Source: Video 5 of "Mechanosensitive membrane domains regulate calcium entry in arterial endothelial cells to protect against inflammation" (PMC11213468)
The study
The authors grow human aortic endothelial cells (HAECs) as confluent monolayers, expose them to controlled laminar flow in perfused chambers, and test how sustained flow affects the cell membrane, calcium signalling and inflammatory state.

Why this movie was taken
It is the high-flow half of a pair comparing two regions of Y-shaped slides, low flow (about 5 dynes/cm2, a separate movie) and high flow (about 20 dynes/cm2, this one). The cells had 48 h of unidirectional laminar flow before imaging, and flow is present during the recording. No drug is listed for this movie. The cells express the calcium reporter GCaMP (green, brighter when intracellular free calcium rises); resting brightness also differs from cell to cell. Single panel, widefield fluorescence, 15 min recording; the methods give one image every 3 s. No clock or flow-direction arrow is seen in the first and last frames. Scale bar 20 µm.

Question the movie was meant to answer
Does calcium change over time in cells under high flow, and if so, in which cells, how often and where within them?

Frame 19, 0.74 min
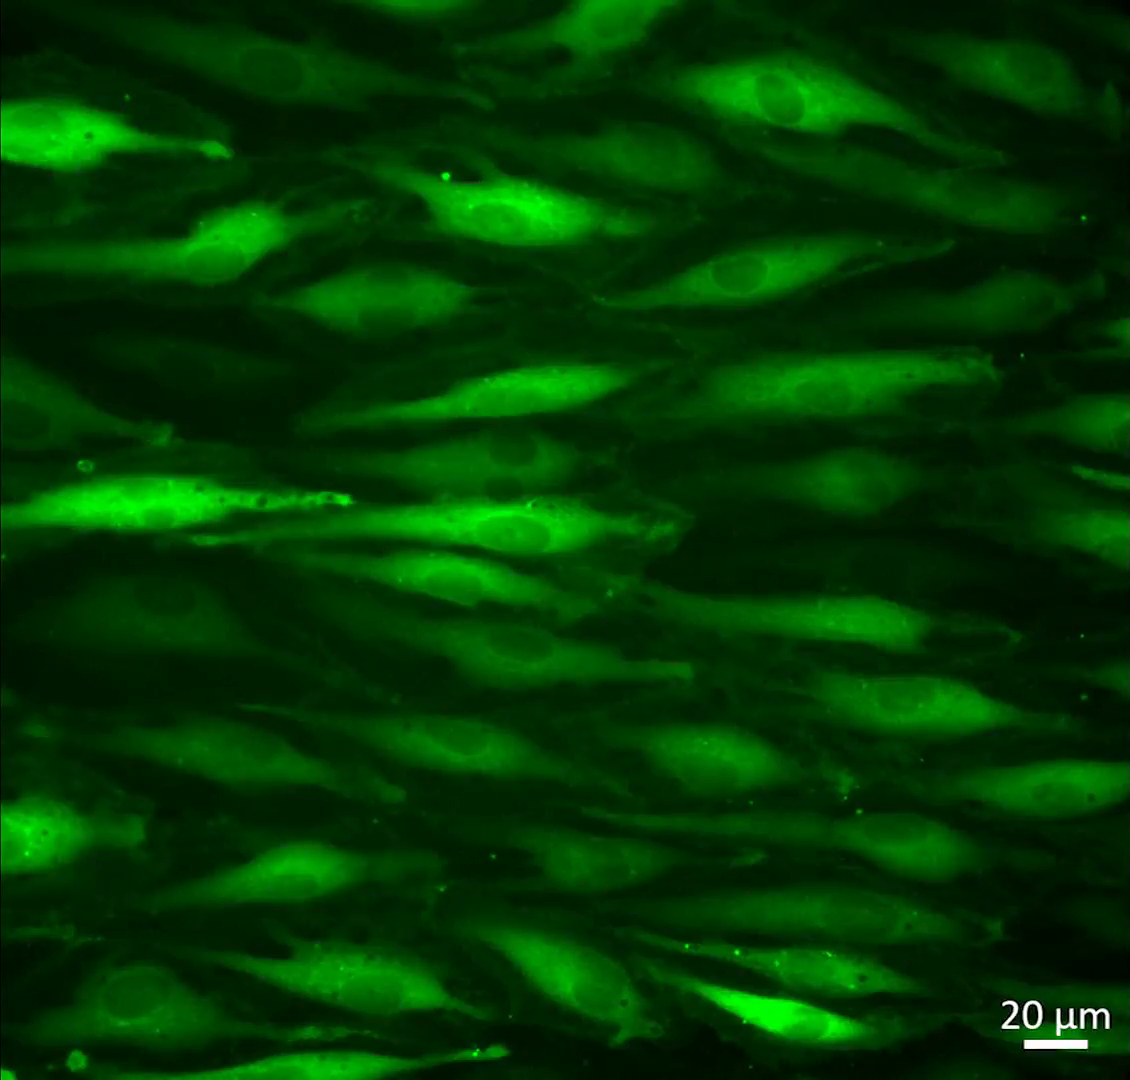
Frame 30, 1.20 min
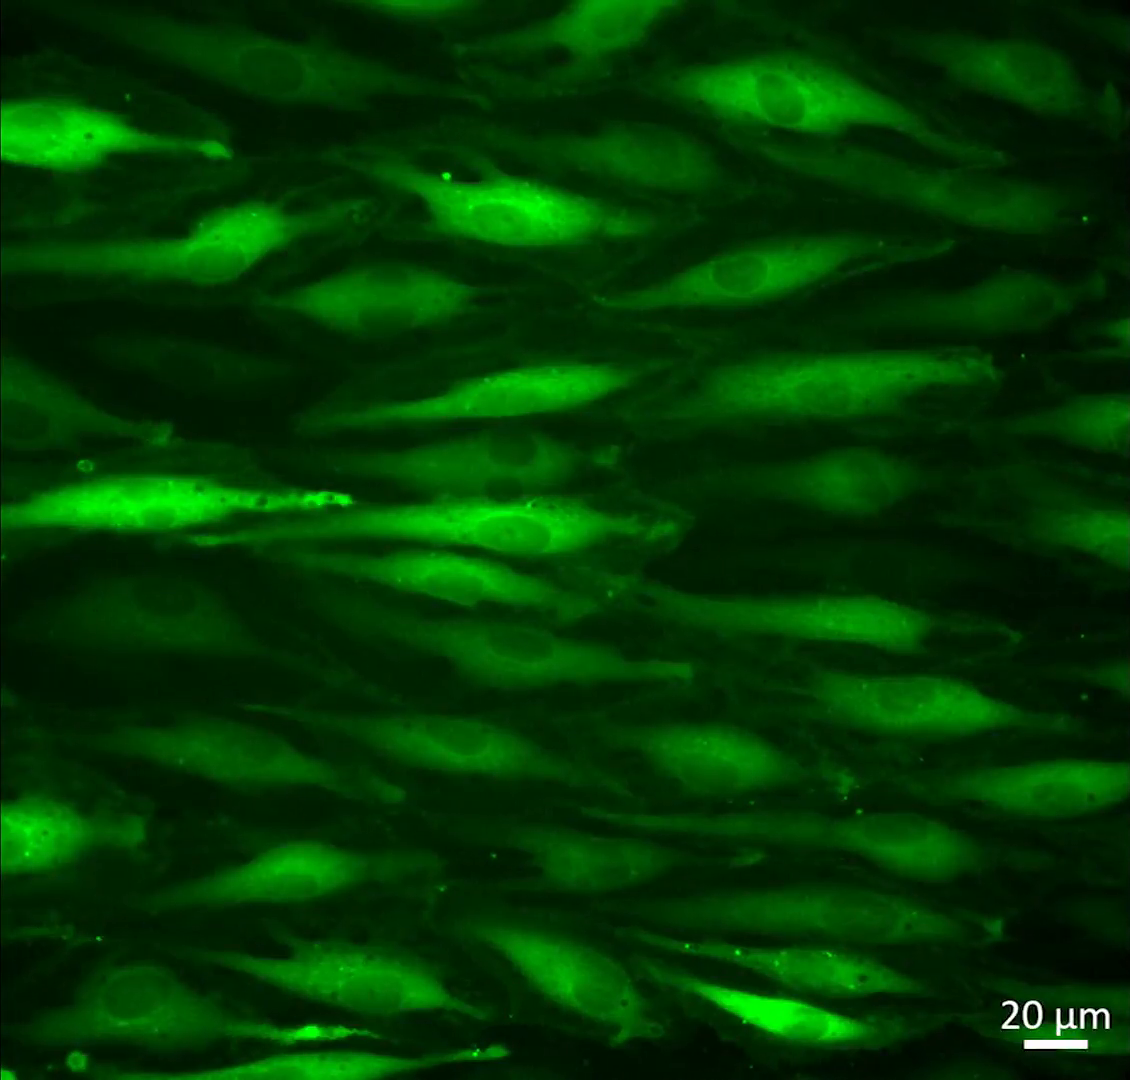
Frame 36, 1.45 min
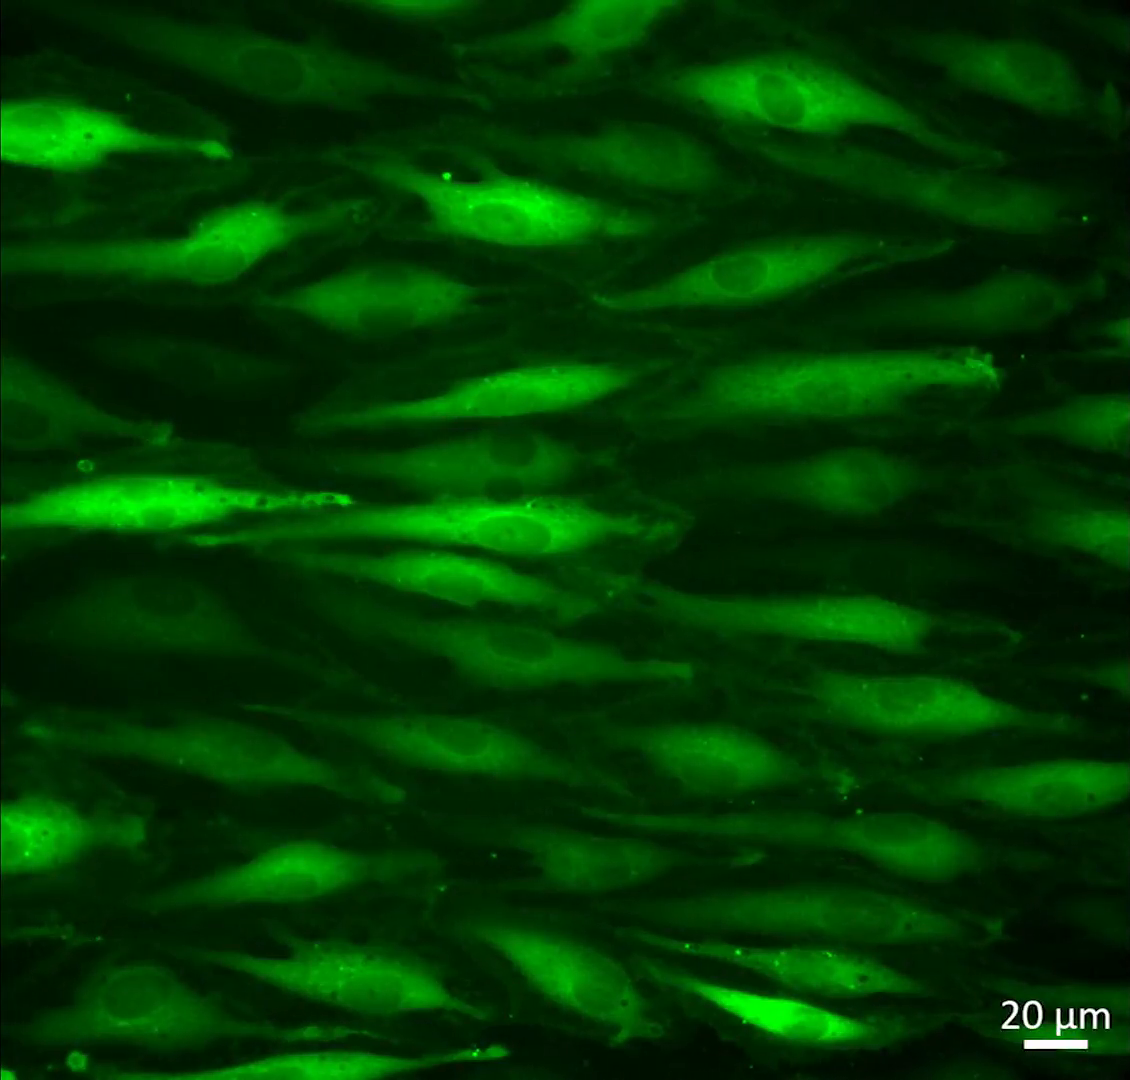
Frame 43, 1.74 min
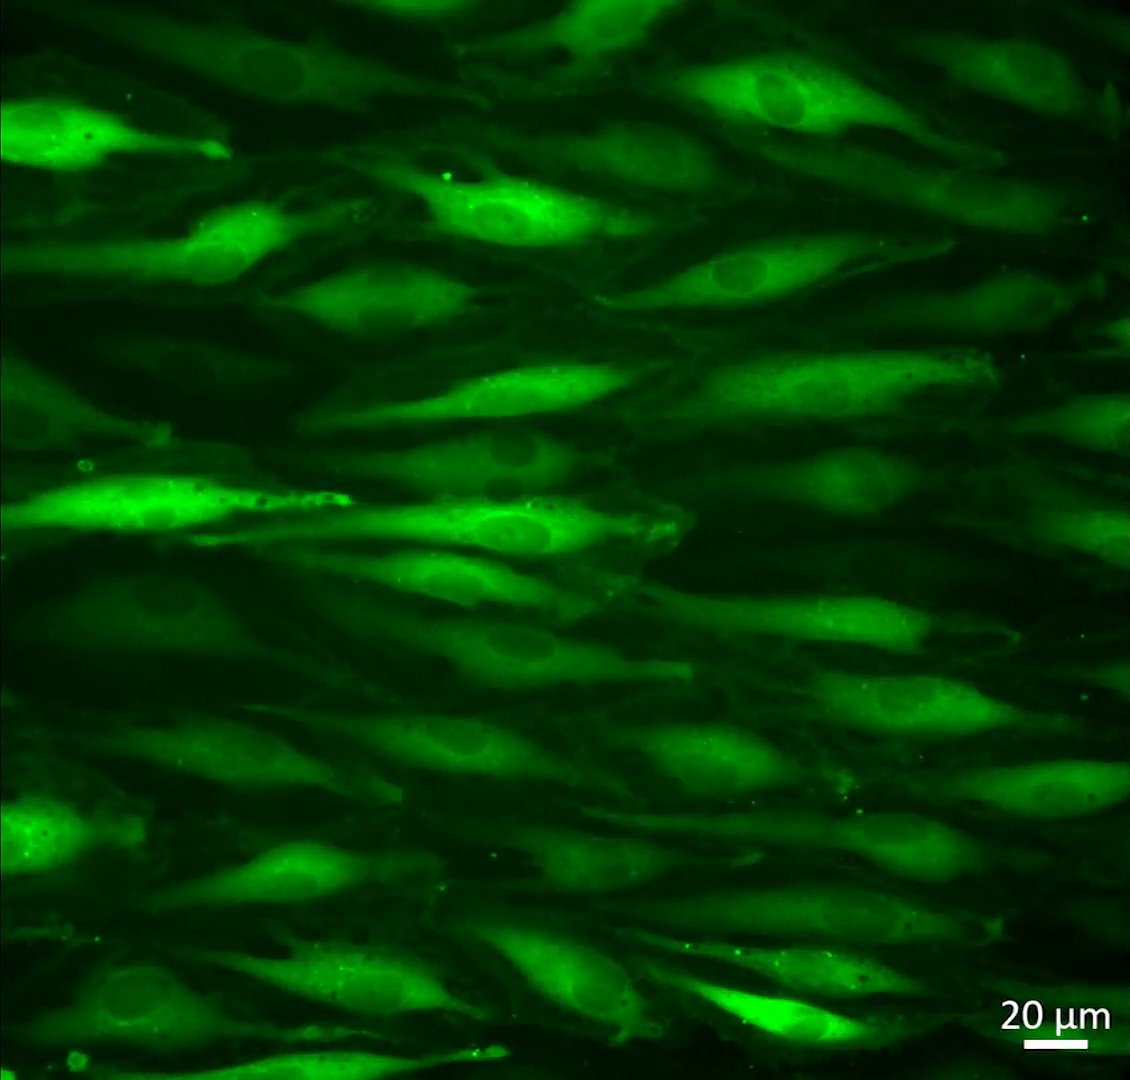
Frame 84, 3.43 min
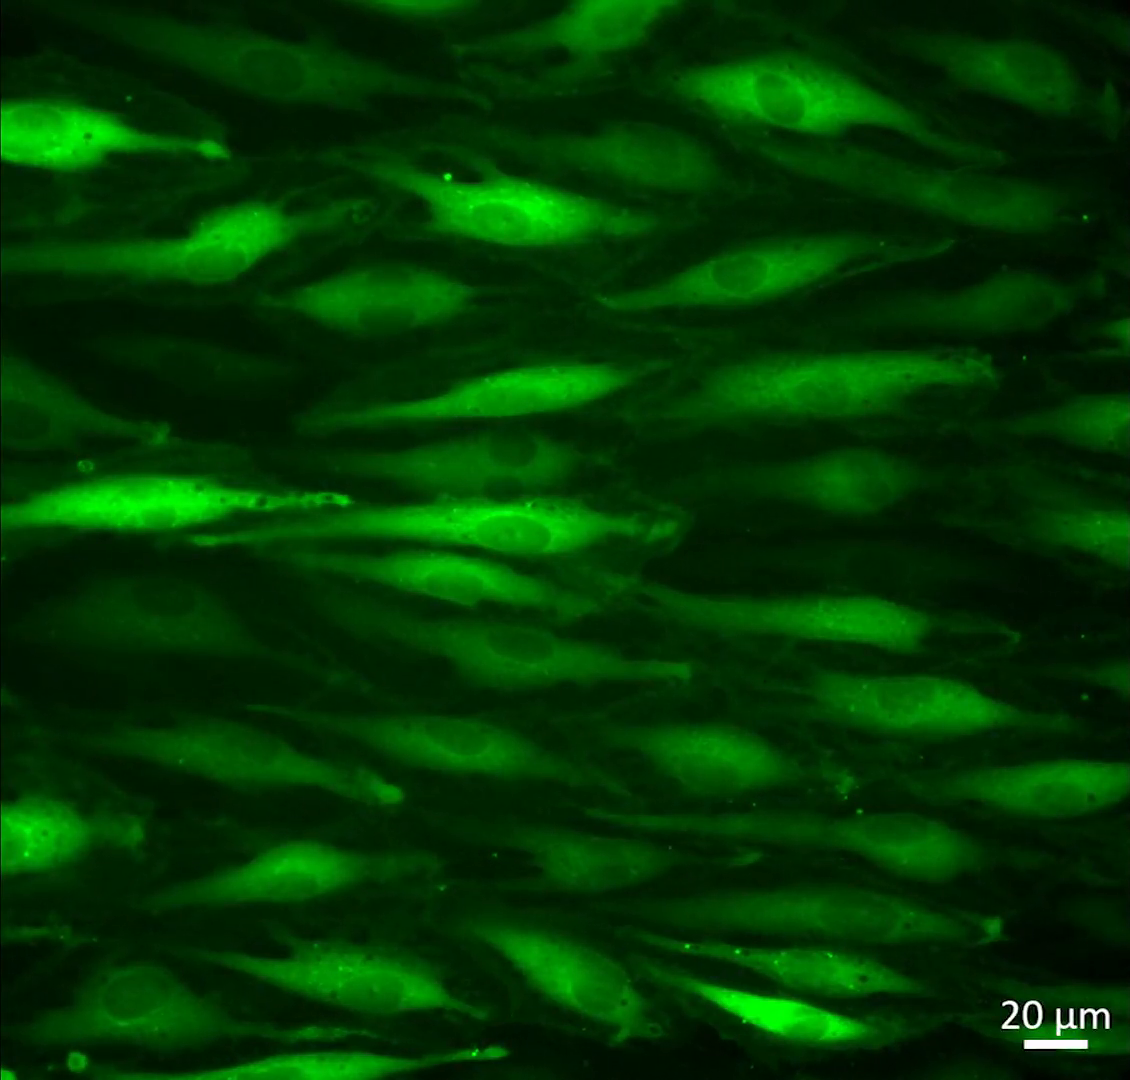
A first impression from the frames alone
Active ends mostly face the same way along the alignment axis. Seen: most identifiable firing ends face right. Exceptions are the lower-left spindle cell, which fires at both ends, and one taper above the broad upper-right cell (6.45 min). Known: endothelial cells polarise under flow, and calcium responses at one cell end have been reported in other work. Inference: entry or release machinery, or the membrane domain that activates it, sits mainly at one flow-defined end. The exceptions suggest a bias, not a rule. Flow direction is unmarked, so upstream or downstream cannot be assigned.

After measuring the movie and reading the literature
Calcium flashes favour the cells' downstream ends
In artery-lining cells kept under strong left-to-right flow, brief local calcium flashes occur mostly at the right-hand (downstream) end of each cell, with a minority at the other end, and this is already a main result of the source paper.

Endothelial cells aligned by 48 h of strong flow show brief calcium flashes at their tips. The reader claimed that most firing tips face right. My tests support this as a bias: the cell body lay to the left of the flash at 24 of 30 sites in this movie (P=0.001), against 46-51% for event-free points, including brightness-matched ones.

Evidence against comes first. In this field the result depends on how far from the flash one looks: 17 of 26 with the shortest strips (P=0.17), 20 of 23 with the longest (P=0.0005). Flash shape has no facing bias. No blind count of all tips was done. What settles the matter is repetition: two other high-flow movies agree, HAEC video 1 (253 of 405 sites) and HUVEC video 9 (227 of 350, with all eight settings P<3e-5). That is 3 of 3 high-flow movies scored. In low flow, 9 of 17 sites were body-left, but this does not differ significantly from the present movie (Fisher P=0.09), so my data do not prove that the bias needs high flow.

Drift is at most 0.1 px, so stage motion does not make the flashes. By eye, about 19 sites are right ends and 3 are left ends. The reader's 6.45-min exception is real. A further exception fires 13 times at x40,y730, apparently on the left tip of a cell whose right tip also fires. The two show no detected synchrony, but this is 1 cell.

The reader could not assign upstream or downstream. The supplement states left-to-right flow in all videos: right is downstream, and this is the paper's own main finding. Figure 2C gives 71-80.5% of active cells downstream and 23-35% upstream; Figure 3A plots this Y-slide experiment; Supplemental Figures 3 and 4 extend it.

Mechanism was not tested by this movie. The paper supports the reader's second option: TRPV4 is not polarised, but its contacts with caveolin-1 are (Figure 5). External calcium and TRPV4 activity are needed, stores and PIEZO1 are not, and cholesterol depletion removes localised activity. Static elongated cells show no facing preference for caveolin and a flat calcium trace, although my detector gave 24 small unresolved events in video 11.

The nearest other paper opened, PMC10086590, shows VE-PTP at the downstream tip. Nothing about the facing bias is new.

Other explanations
1. Counting or visibility bias, about 5%. For: dim overlapping tips; 17/26 at the shortest strip. Against: matched event-free points give 46-47% body-left; two further high-flow movies agree.
2. Drift, focus or codec artefact, about 1%. For: near-duplicate frames. Against: drift 0.1 px or less, recurrent localised flashes.
3. Uniform machinery with larger relative change in thin tips, about 4%. Against: predicts both ends equally, unless downstream tips differ in thickness, which I did not test.
4. Store release at one end, about 5%. Against: paper reports persistence in CPA and loss with EGTA.
5. Elongation alone, about 3%. Against: static elongated cells show caveolin at either end (26 cells, left vs right NS) and a flat calcium trace (Figure 4C-D); activity stops in the static period (Supplemental Figure 4D). Contrary measurement: my detector found 24 small events in static video 11; I did not resolve whether these are moving edges, codec refreshes or calcium.

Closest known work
PMC11213468 (opened, the source): same movie and conclusion, with flow direction, larger counts and mechanism. Nothing is left as new for the facing bias.
PMC10086590 (opened by search words): VE-PTP collects at the downstream tip under high shear in mouse aorta and in HUVEC; same facing and flow dependence, but a protein stain, not calcium.
PMC10774230, PMC12877406 (abstract openings only): VE-PTP and Notch1 downstream polarity. PMC3798183 (abstract opening only): Golgi/MTOC upstream of the nucleus. PMC6297820 (abstract opening only): shear-induced ATP release in caveolae then calcium influx; end facing not mentioned there.

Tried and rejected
Plume-shape asymmetry as facing test: no bias (14 vs 16), not used. Short-strip facing tests in this field: not significant (17/26, 17/24), reported as counter-evidence. Fisher test of high versus low flow: P=0.09 and 0.12, so a flow-dependence claim from my data was dropped. Correlation between different cells (r=0.44): not trusted, codec refreshes regularly. Video 6 active-area map: spoiled by overlays. First video 6 attempt produced no output.

